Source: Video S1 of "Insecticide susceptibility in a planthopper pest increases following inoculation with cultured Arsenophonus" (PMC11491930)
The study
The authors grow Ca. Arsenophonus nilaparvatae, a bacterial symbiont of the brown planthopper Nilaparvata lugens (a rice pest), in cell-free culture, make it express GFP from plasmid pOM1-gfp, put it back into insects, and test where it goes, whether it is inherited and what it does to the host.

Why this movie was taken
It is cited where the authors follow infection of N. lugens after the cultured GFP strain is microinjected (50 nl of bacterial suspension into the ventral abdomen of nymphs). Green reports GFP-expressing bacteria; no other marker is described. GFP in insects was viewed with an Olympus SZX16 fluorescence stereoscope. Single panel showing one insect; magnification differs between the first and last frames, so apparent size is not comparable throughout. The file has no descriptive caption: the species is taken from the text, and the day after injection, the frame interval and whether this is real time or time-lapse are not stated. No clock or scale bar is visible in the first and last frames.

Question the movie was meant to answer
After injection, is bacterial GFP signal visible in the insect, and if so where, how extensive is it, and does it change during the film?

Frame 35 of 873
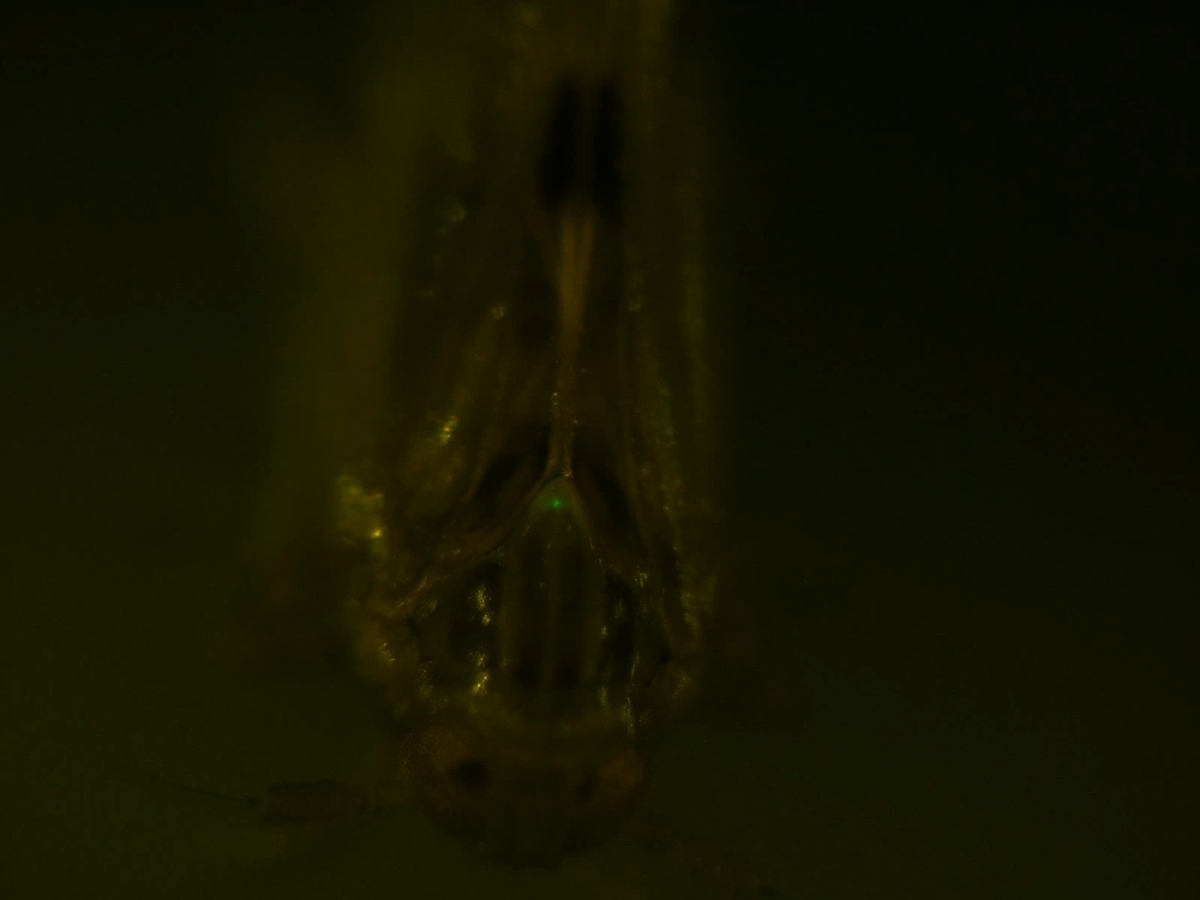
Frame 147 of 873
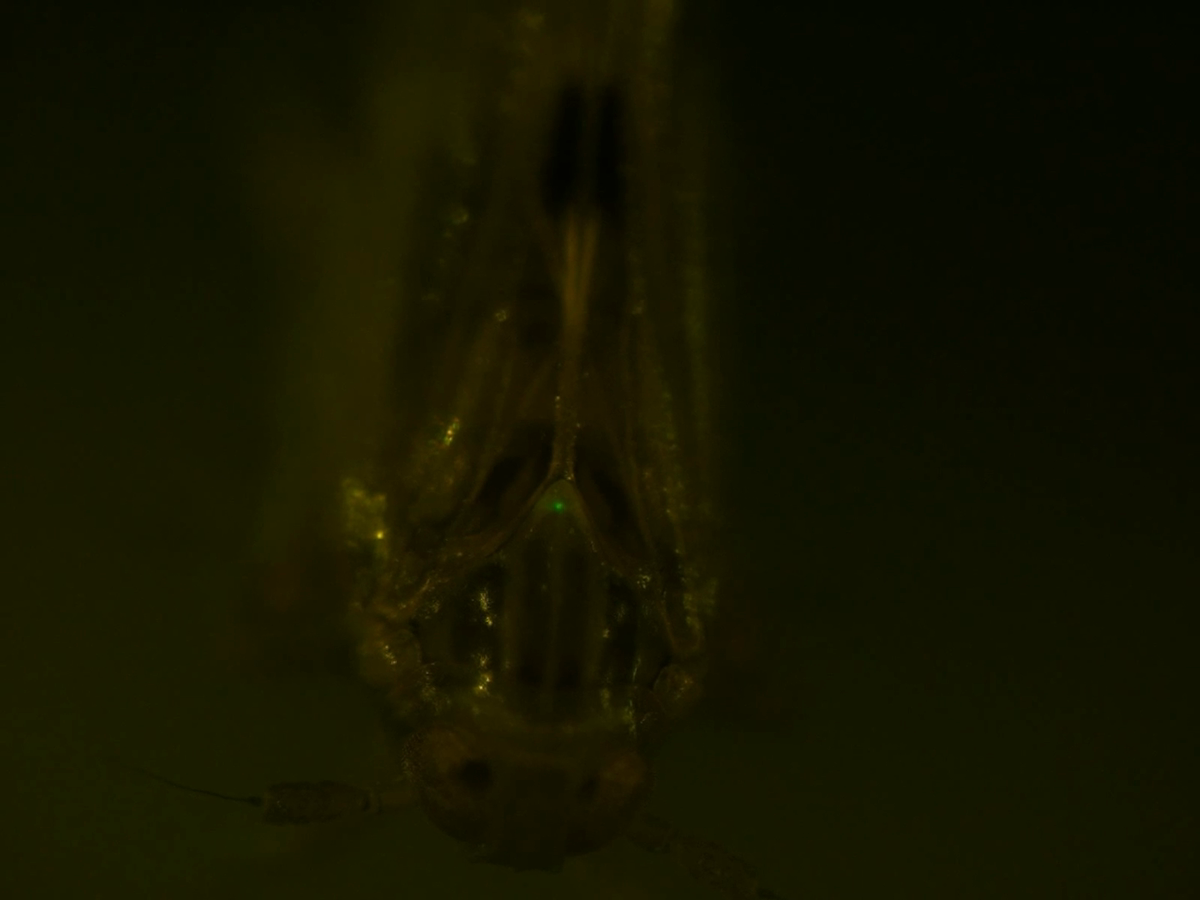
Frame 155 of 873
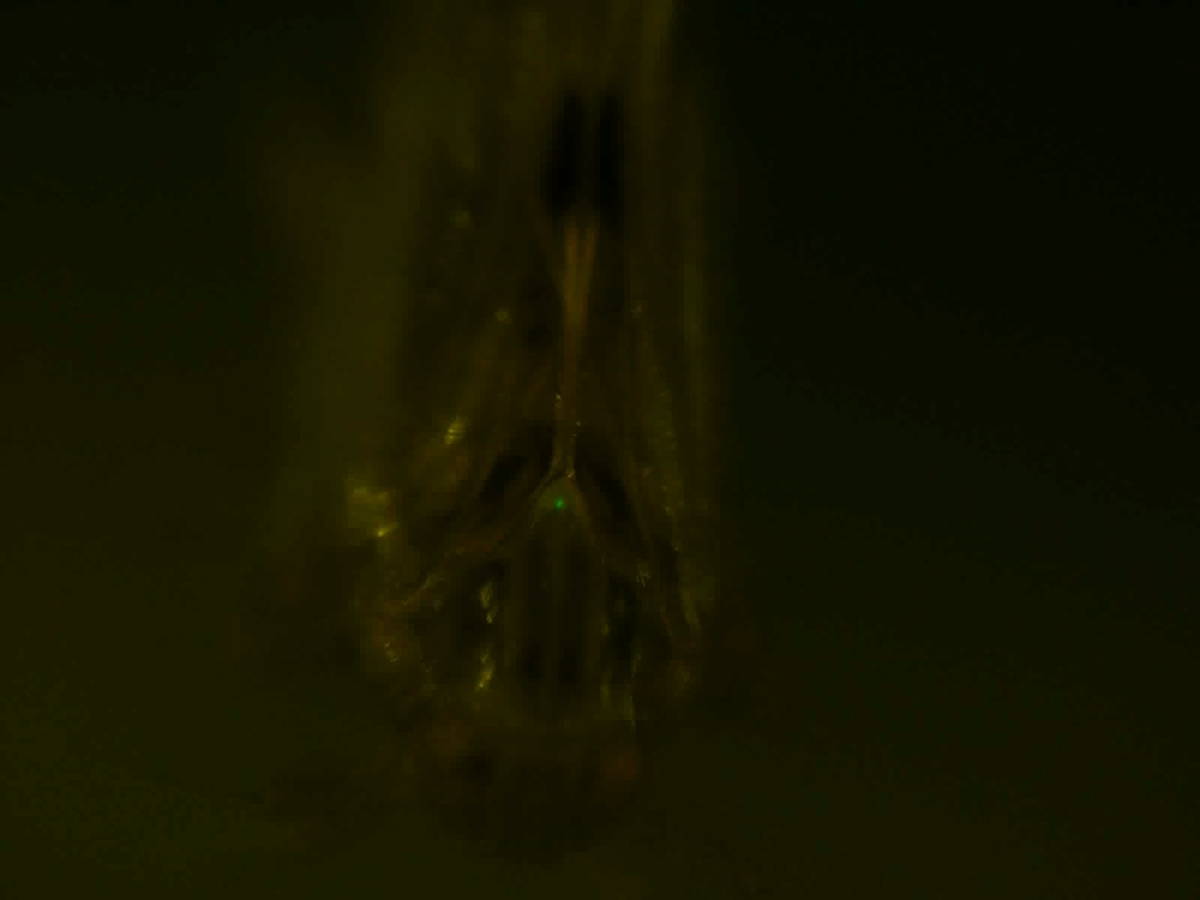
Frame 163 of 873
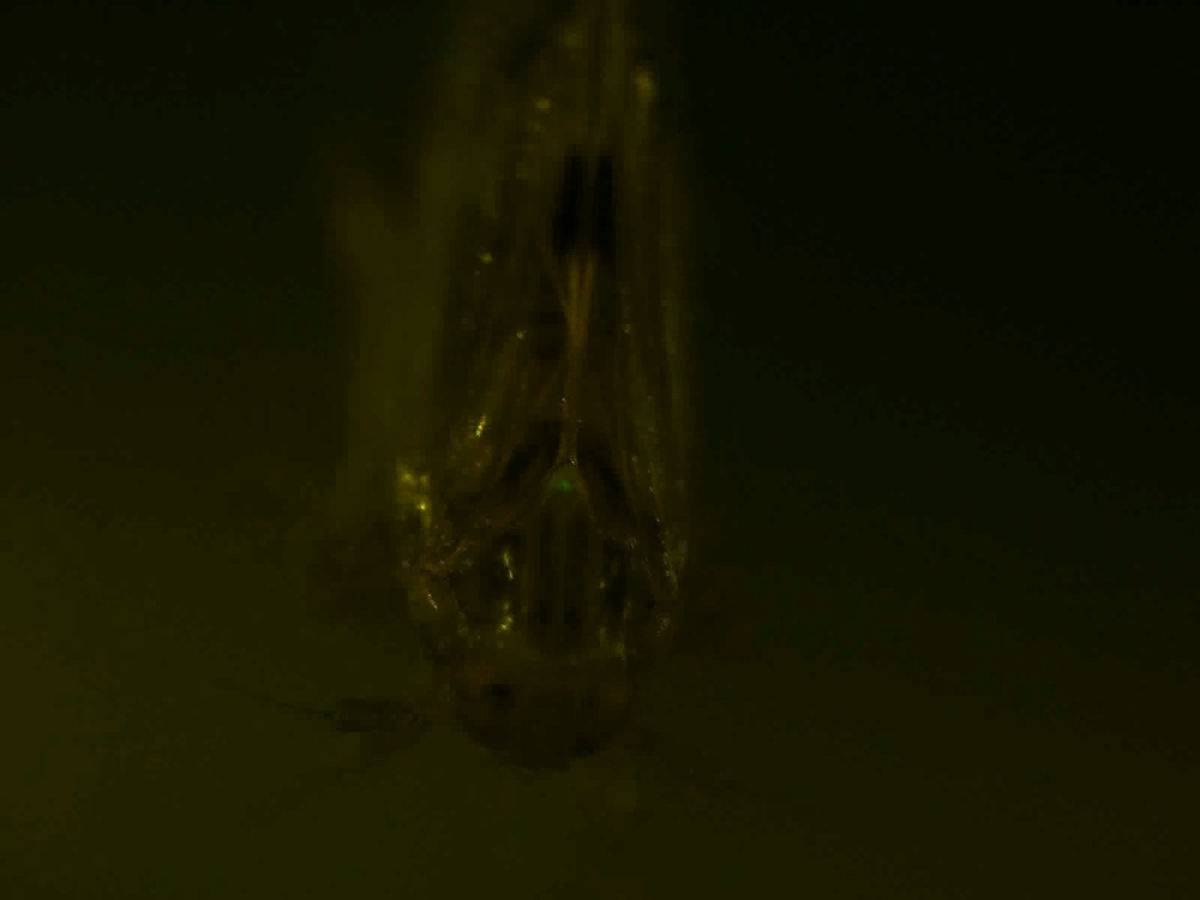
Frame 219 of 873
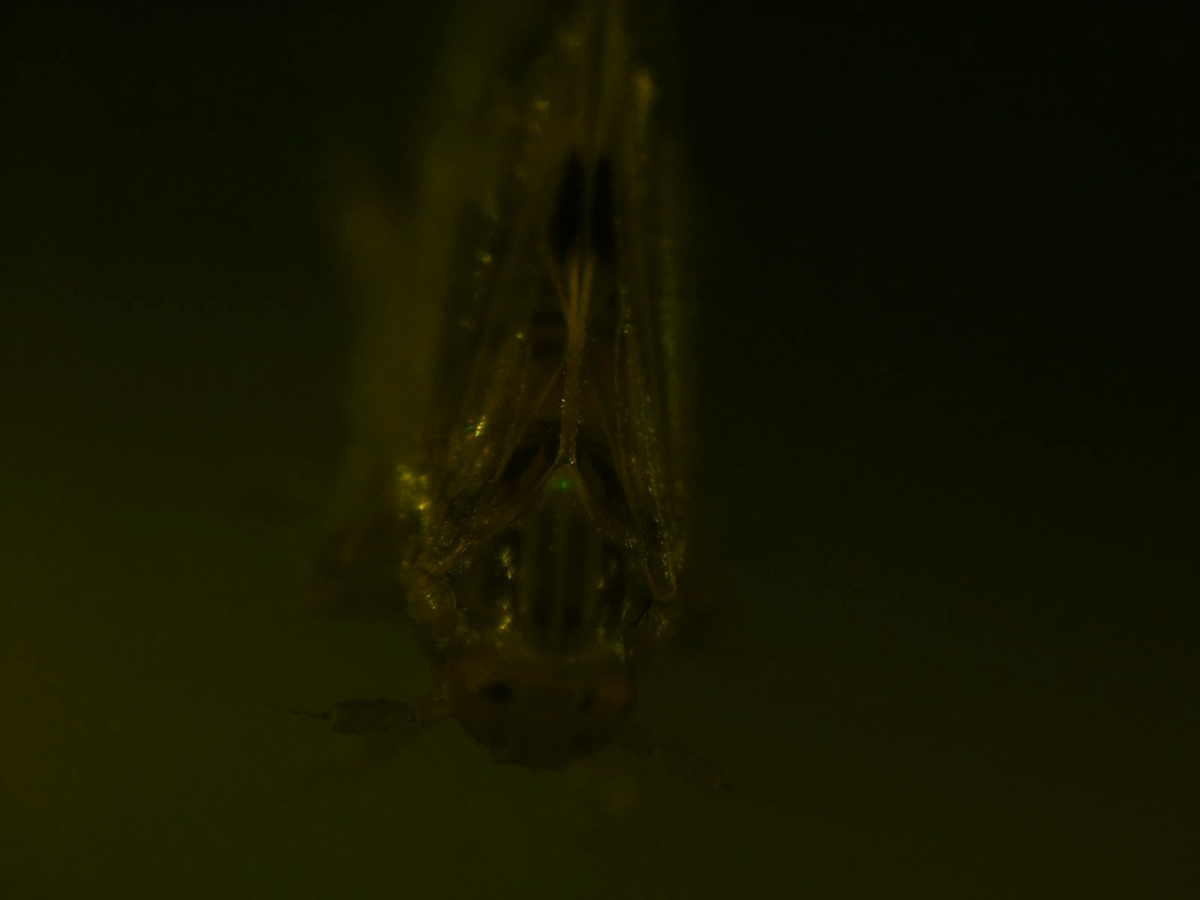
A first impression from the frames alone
The only detectable GFP-like deposit rides on a beating tissue beneath the scutellum. Seen: in every long steady stretch the focus swings along the body axis about every 10 to 12 frames, by roughly a tenth to a fifth of its width, while the scutellar border and wing and thorax points barely share the motion. Established: insects circulate hemolymph with a dorsal vessel and accessory pumps, and many have a wing-circulation organ under the scutellum. Inference: the source lies inside the living insect, in or on such a pump or a tissue pulsed by it. The background describes injection into the ventral abdomen and gives no reason to expect the brightest visible site to be a thoracic pulsatile organ. Natural fluorescence of that organ is not excluded.

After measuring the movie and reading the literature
Green spot in planthopper's thorax rocks rhythmically
In the one living planthopper filmed, the single green spot seen from above, just inside the rear tip of the thorax, rocked rhythmically in 5 of 5 steady stretches while tracked body-surface landmarks moved far less; that it is bacteria on a beating vessel is likely but untested.

The decisive controls are missing: no uninfected insect filmed from above, no marker for bacteria or organ, no clock. The uninfected dorsal stills (Fig. S5) could not be opened. What follows concerns one insect.

The film zooms in on a living adult planthopper. The only obvious green on its exposed back is a compact spot just inside the scutellar tip, with a local excess of 31-52 units against at most 6.9 elsewhere (5 frames). Wings hide the abdomen, so other infection may exist.

The spot rocks. After collapsing repeated images and subtracting landmark motion, it swings along the body axis in 5 of 5 steady stretches, with best-fit periods of 9.9-12.6 file frames and travel of 13-17% of its width at each zoom. Travel that grows with magnification belongs to the animal. Median landmarks carry only 3-21% of it, the scutellar tip 4-24%. Its green core brightens in step with position in 4 of 4 stretches tested, though a fixed measuring box contributes.

Some results limit this. Two stretches share noticeable drift with the landmarks; a few single landmarks peak weakly near the same period; cuticle patches closest to the spot tracked too badly to use at high zoom. The faint arm beside the spot does not move consistently with it. With 2.5-3 images per cycle, the true rate may be aliased.

What is seen is a rhythmic green source moving separately from the tracked landmarks. That it lies inside is inferred. A circulatory pulse is a good guess: the site is midline, and grasshoppers have pulsing scutellar wing-heart branches. Breathing, gut or muscle could also do it. Bacteria are likely, because the paper cites the film for a focal infection. Its Fig. 5P shows midline thoracic green in 3 of 7 infected insects, but 4 of 7 lack it, and infected S. furcifera shows no such spot at the scutellar tip. So even the site's recurrence is uncertain, and autofluorescence of a moving organ is not excluded.

The passages read do not report the position or rocking. The nearest work opened, PMC7688319, shows injected bacteria gathering on the abdominal heart across insects, including Hemiptera. What would be new is a thoracic site, a native symbiont and live movement; my searches found no such case. This is at most a new case of a known kind. Filming uninfected insects the same way, then bacterial FISH with muscle staining, would settle it.

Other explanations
1. Whole-insect or camera vibration: 2%. Against: median-landmark slopes 0.03-0.21, no matching median-landmark period. For: some shared drift in 2 of 5 stretches.
2. Codec or repeated frames: 2%. For: frames repeat in fours. Against: landmarks in the same images do not oscillate alike; amplitude scales with zoom.
3. Autofluorescence of a moving host organ or its contents: 20-25%. For: no uninfected dorsal control seen. Against: distinct green; none comparable in the uninfected lateral insect of Fig. 3D, which shows this site poorly.
4. Bacteria in passive tissue moved by breathing, gut or muscle: about 25%. For: no organ marker and rate unknown. Against: local regular midline rhythm.
5. Surface particle: below 3%. Against: should move with the tip; but cuticle directly over the spot was not reliably tracked.
6. Glow from deeper, modulated by a moving window: about 5%. For: the faint left arm does not follow consistently. Against: compact focus displaced as a whole.
Rivals 3 and 4 overlap with parts of the best reading, so figures are not exclusive.

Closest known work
Nearest opened: PMC7688319 (passages): injected GFP E. coli and haemocytes aggregate on the abdominal heart across insects, including six Hemiptera species, 'nowhere else in the body'. Same: injected bacteria focus on a dorsal circulatory organ. Differs: abdomen, E. coli, no symbiont or planthopper in the passages read. Left as new, if the reading is right: a thoracic site, a native symbiont, and movement filmed in the living insect.
PMC3510235 (passages): mosquito pathogens accumulate on the heart. Same kind; other host, microbe and region.
PMC10036482 (passages): grasshopper scutellar wing-heart branches pulse at 0.64 Hz, dorsal vessel at 2.1 Hz. Same region and pulsing; no bacteria. 
PMC6771839 (passages): pOM1-gfp Arsenophonus nasoniae in Nasonia; no thoracic pulsing focus in passages read.
PMC6121077 (not opened; search abstract only): mosquito haemocytes at retrograde-flow structures; may be a nearer parallel.

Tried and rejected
Whole-body or camera motion: rejected as the main cause, though some drift is shared. Duplicate frames/codec: limits timing, does not explain the motion. Chance rhythm (1,000 shuffles per stretch): rejected; shuffling ignores autocorrelation, so landmark spectra are the better control. Second dorsal green site: none comparable in 5 frames. Pump-like opposite motion of the left arm: inconsistent. Near-focus cuticle patches: too poorly tracked at high zoom to use. First landmark script failed, replaced by a check. Fig. S5 image refused. Dropped from the earlier draft: 'early after injection' and 'seeding site', because neither day nor later spread is shown.

